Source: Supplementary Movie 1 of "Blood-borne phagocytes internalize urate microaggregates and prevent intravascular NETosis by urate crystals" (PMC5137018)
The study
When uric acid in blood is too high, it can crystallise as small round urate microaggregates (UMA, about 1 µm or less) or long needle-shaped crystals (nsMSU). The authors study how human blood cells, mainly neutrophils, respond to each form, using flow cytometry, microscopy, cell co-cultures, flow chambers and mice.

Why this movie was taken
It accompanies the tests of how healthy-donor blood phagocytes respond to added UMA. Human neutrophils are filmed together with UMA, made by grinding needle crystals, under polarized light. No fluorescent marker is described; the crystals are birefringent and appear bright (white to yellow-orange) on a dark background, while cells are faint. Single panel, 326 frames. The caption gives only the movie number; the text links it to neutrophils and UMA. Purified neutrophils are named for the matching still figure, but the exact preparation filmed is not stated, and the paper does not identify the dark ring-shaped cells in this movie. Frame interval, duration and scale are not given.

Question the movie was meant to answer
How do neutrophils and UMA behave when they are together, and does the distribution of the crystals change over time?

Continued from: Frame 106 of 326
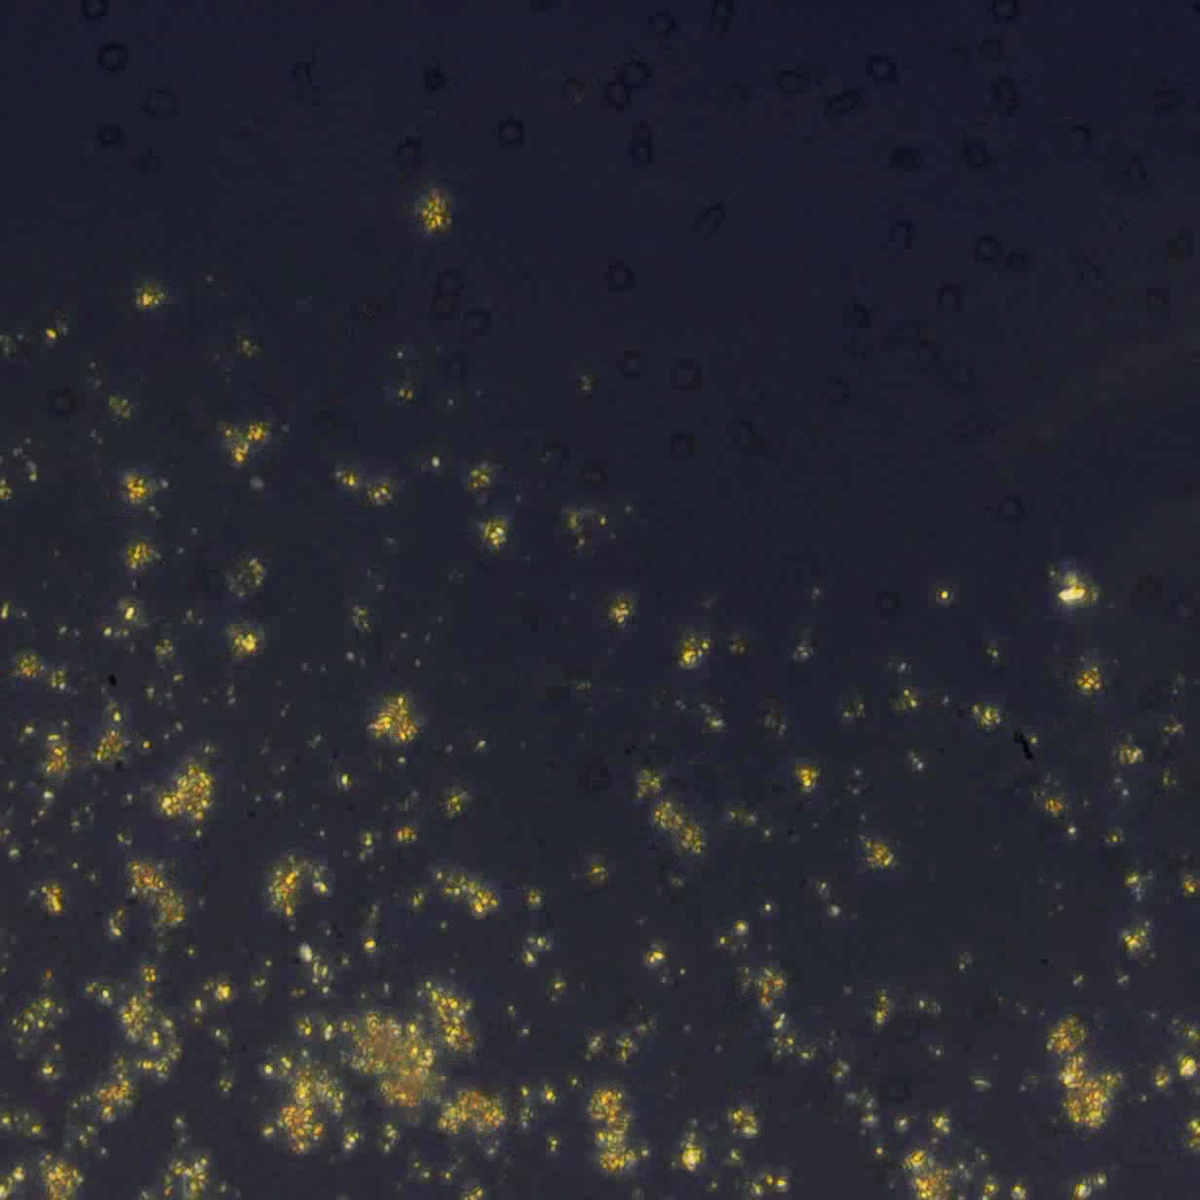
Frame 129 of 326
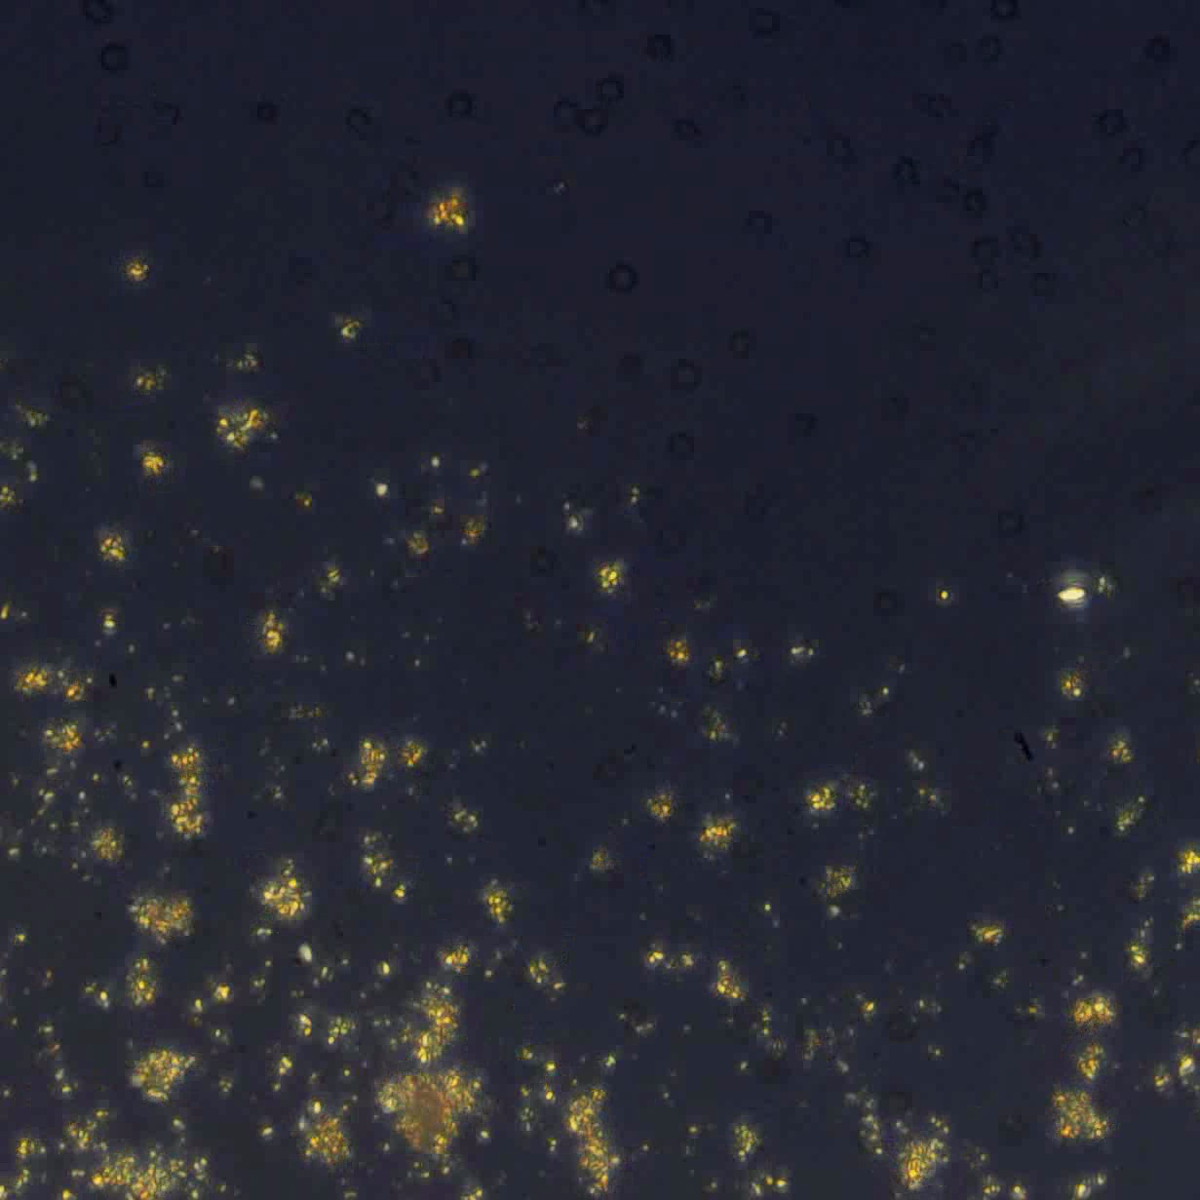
The phagocytes hidden in the heap have probably rounded it up again by drawing in its flanks. It first sprawls and shifts away from the lower flank cluster, which is left separate. It then takes in the lobe on its other side, ending as a roundish mass with an upright column attached. Its core is hazy inside a rim of sharper grains, so the settling I inferred earlier was partial at most. Several cells pulling on a shared load, with grains sticking together, would explain this.

Around it, single loads keep changing shape in opposite ways. A compact cluster stretches gradually into a slender column, a two-lobed one rounds up before broadening, and the loose arch gathers into two clusters. Another stays compact until late, then splits. Such uncoordinated extension and retraction fits crawling cells, and a bright grain among them stays fixed. The isolated carrier creeps about half a ring-cell diameter while widening. Uptake still cannot be told from surface binding.

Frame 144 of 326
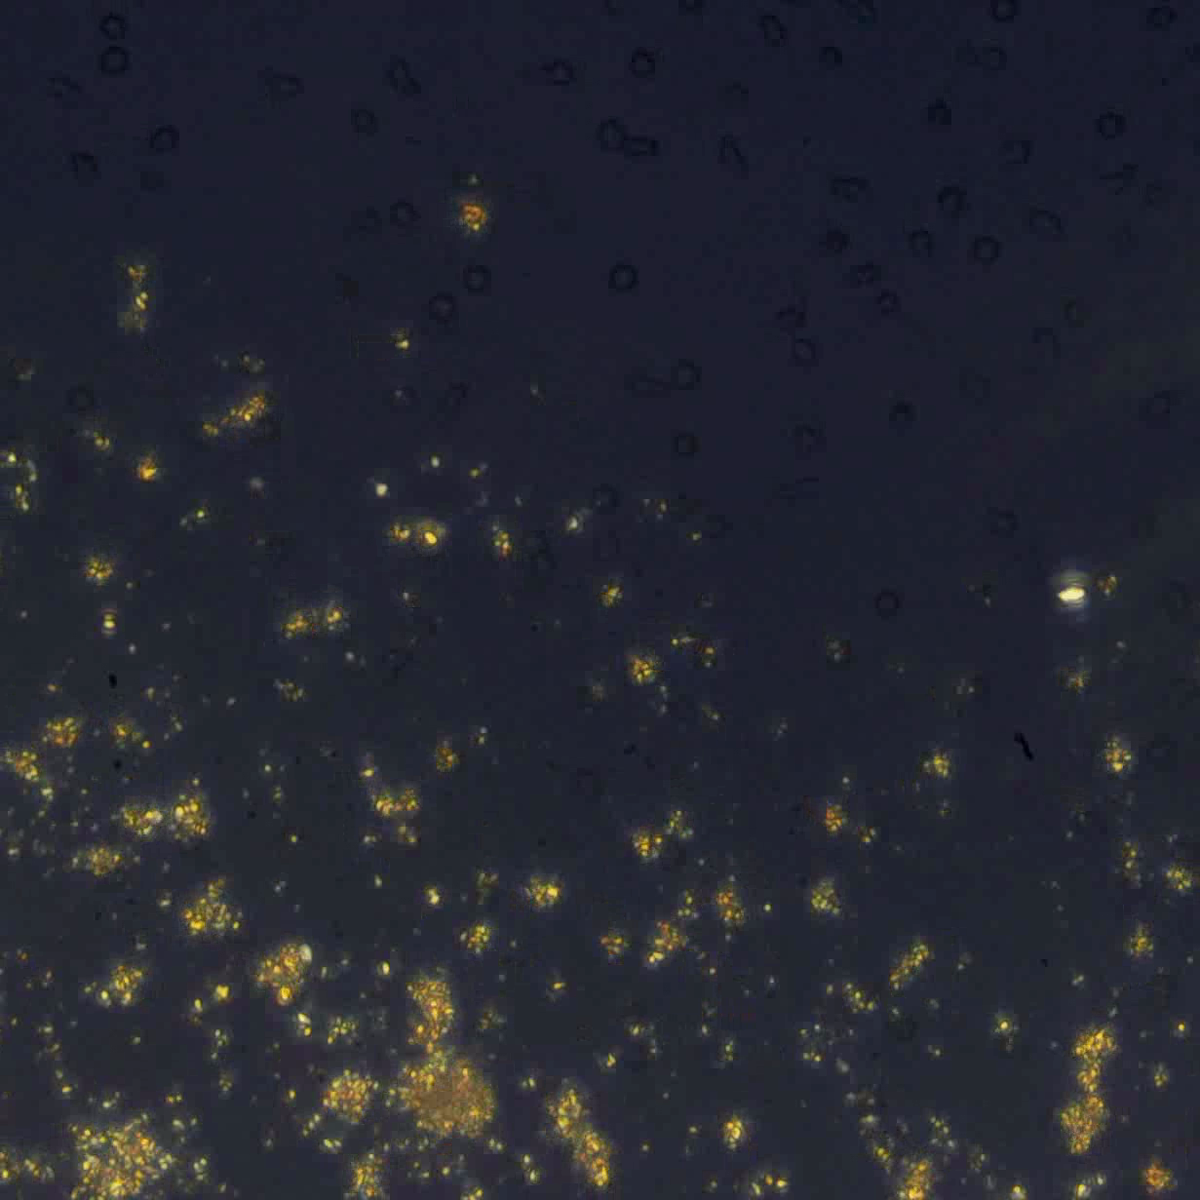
Neighbouring phagocytes hidden under the urate probably pass part of a load between them here. One cluster shifts toward its neighbour until it rests against a large grain that stays put. That neighbour then stretches out a lobe, which briefly bridges the two, lets go and joins the receiving cluster, while the donor rounds up again. The moving lobe could be a loaded cell changing partners or grains being pulled across. A two-lobed column nearby swings from upright to nearly level and draws its lobes apart, though a grain still links them, as two attached cells might.

Gathering also extends at the margin, where a small cluster creeps toward a stationary one and meets it. The heap becomes rounder and hazier, losing much of its sharp rim. The isolated carrier advances slightly less than a ring-cell diameter while tightening. More ring-like cells look elongated, which fits tilted red cells as well as polarized leukocytes; none shows an obvious load.

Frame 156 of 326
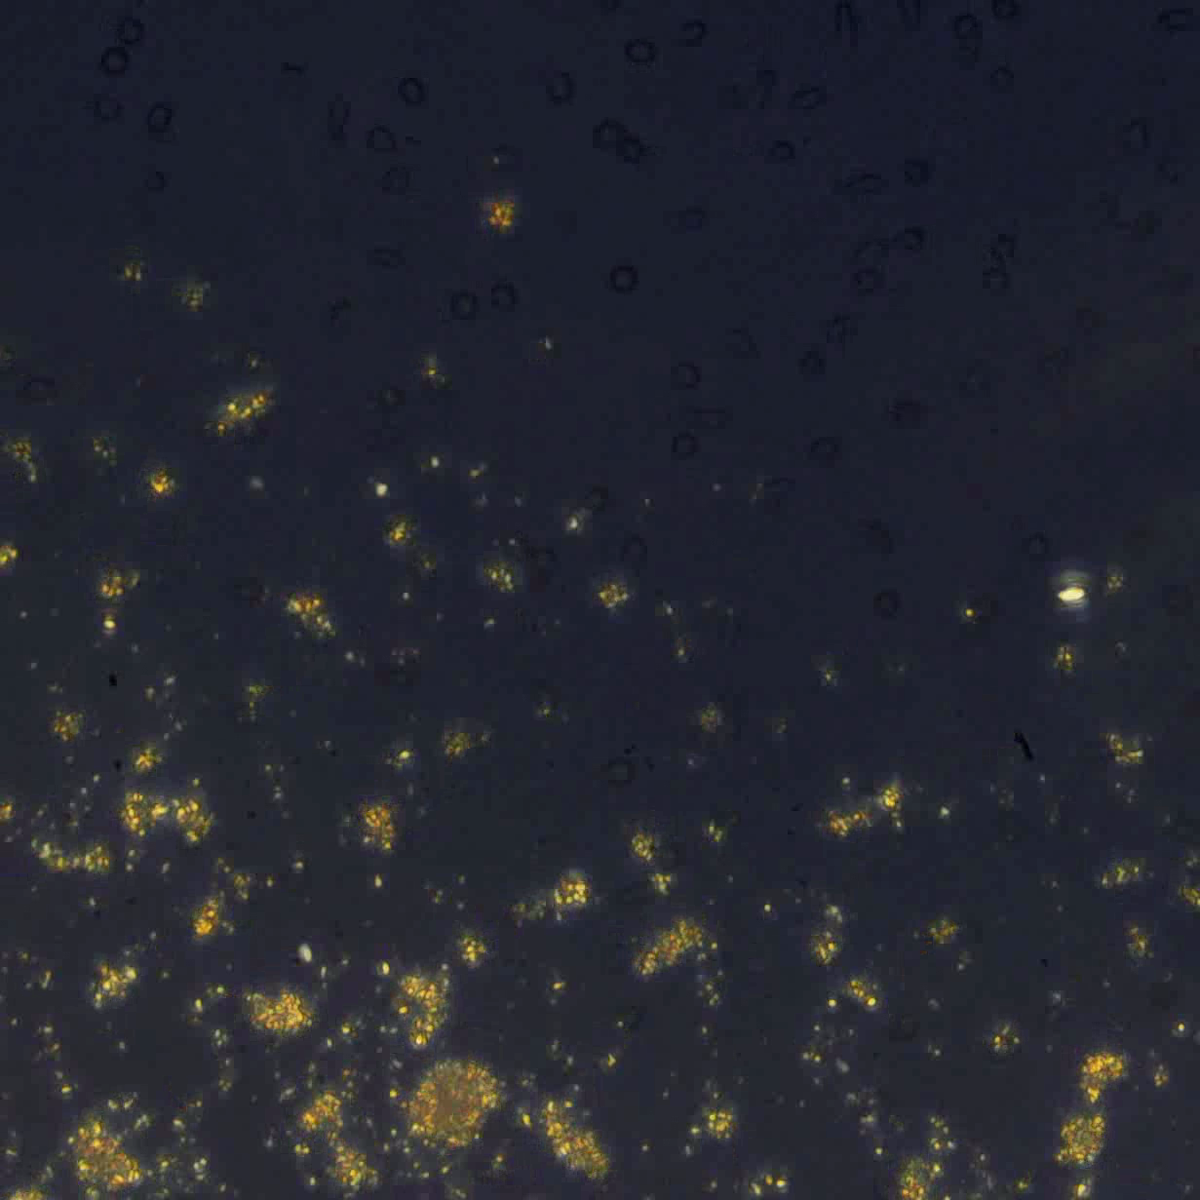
Phagocytes hidden under the urate probably keep pooling some loads and dividing others, so the heap is not simply absorbing everything around it. It stays round with a hazy core, while the upright column that had joined it narrows at their junction and separates, keeping its own shape. Beyond it, three small clusters first line up into a chain, close into a slanted band by mid-interval, then thicken into one oblong. Several cells meeting could do this, with grain-to-grain sticking helping to hold the product together.

A looser, multi-lobed cluster gathers early into a compact upright one. Another draws away from the large stationary grain it had touched and flattens sideways, so contact with urate does not always become capture. At the margin, a column tilts and splits: one lobe travels about two ring-cell diameters while the other hardly moves, which argues for separate cells rather than shared flow. The isolated carrier advances about one ring-cell diameter, still compact.

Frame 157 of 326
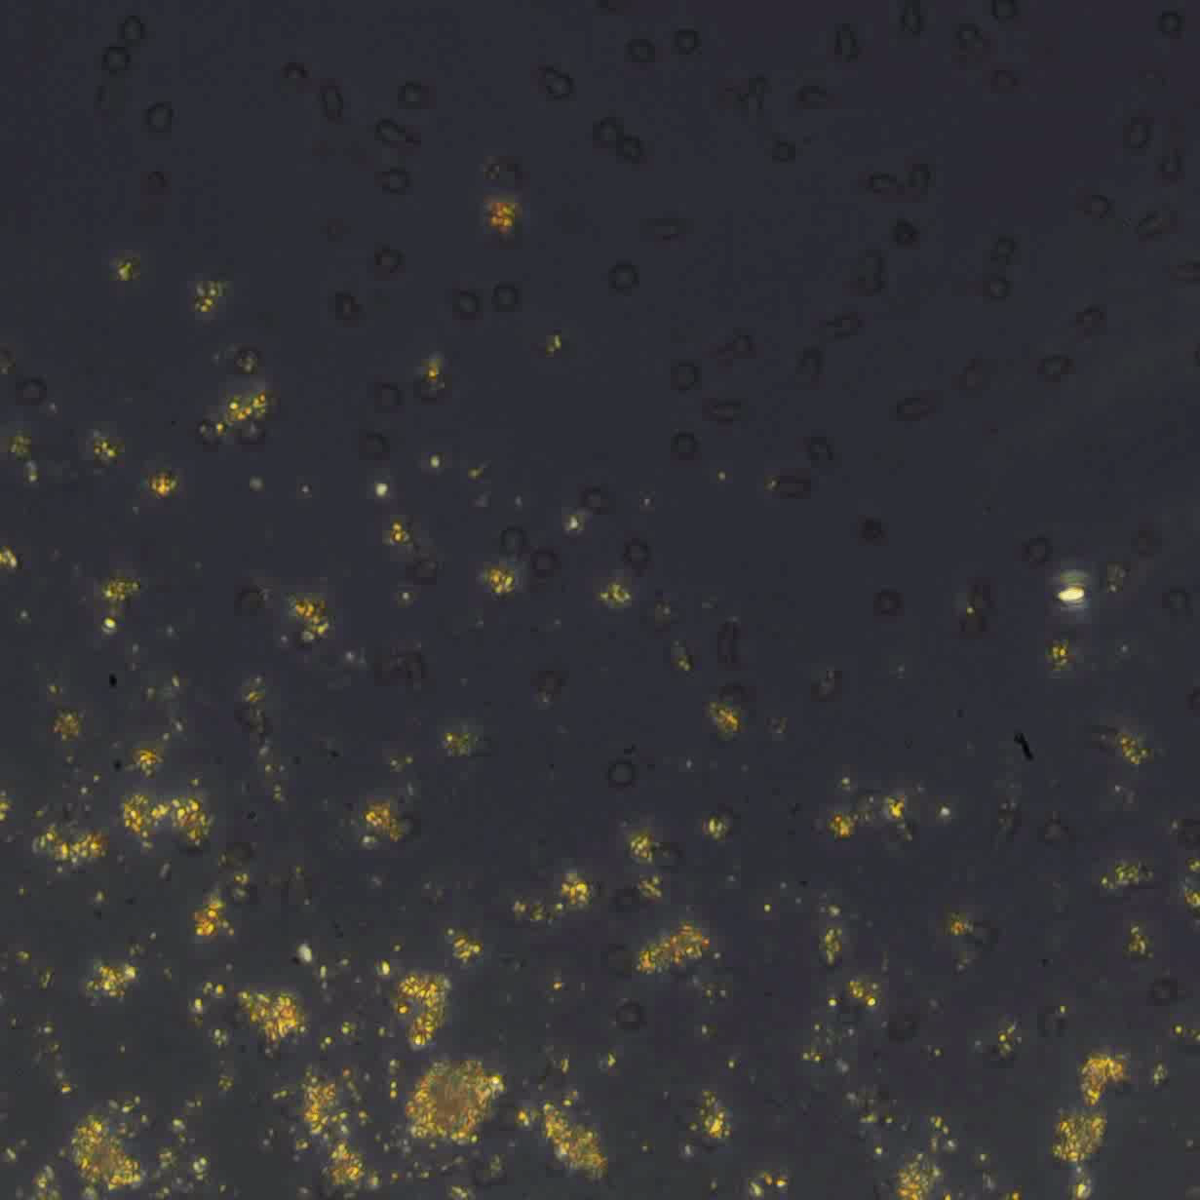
Phagocytes hidden under the urate probably reshape several loads independently within this single-frame step. One large oblong cluster becomes wedge-shaped, with one flank thinning out and grains massed on the other. An upright cluster above it draws into a shorter, skewed form, and a flat row of grains nearby thickens. The two-lobed group of grains further along loses some of the link between its lobes, one of which becomes more compact. Large single grains stay put, so shared flow still explains this poorly. The heap keeps its hazy core but becomes less round, with a bright grain at its edge; the isolated carrier hardly moves.

Ring-like cells now show clearly among the urate, several lying against clusters without grains spread over them, which fits bystander red cells better than loaded neutrophils. The background lightens just as the urate signal drops by about 15%, so the lighting or polarizer setting probably changed; neither arriving cells nor lost crystal need be involved. The urate shifts no more than in neighbouring single-frame steps, so the reshaping looks ordinary and no stretch of time seems to be missing.

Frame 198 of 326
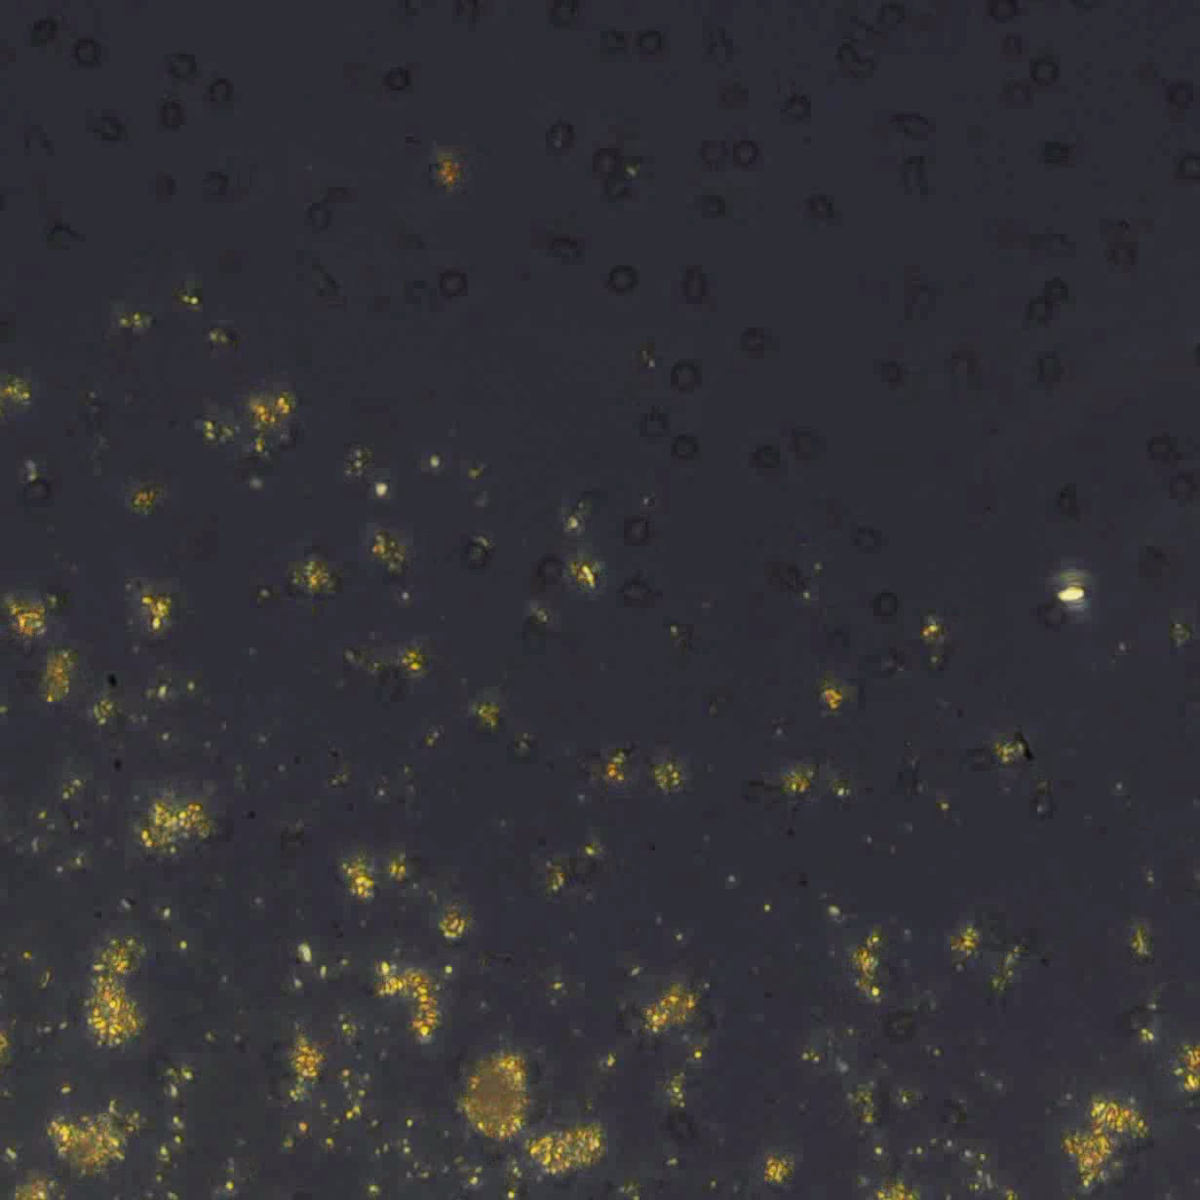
Phagocytes hidden under the urate are probably making longer, more directed trips here, with loads merging and parting along the way. The flat row of grains beside the two-lobed group first compacts, then leaves that group and travels about six ring-cell diameters. It meets a small cluster late in the interval and ends as an upright oblong. The two lobes it left behind draw together into one mass. The wedge-shaped cluster first moves away and joins a smaller one, then turns and, during the second half, covers about four ring-cell diameters to join another, nearly stationary cluster. Single bright grains stay put, so crawling explains these trips better than flow.

The upright column that had parted from the heap lengthens until its foot touches the heap again, bridges to it, then separates as an arch. The heap rounds into a smooth oval with a hazy core, so brief contact did not mean capture. The isolated carrier slips back slightly, then stretches and advances more than two ring-cell diameters, as a repolarizing neutrophil might.

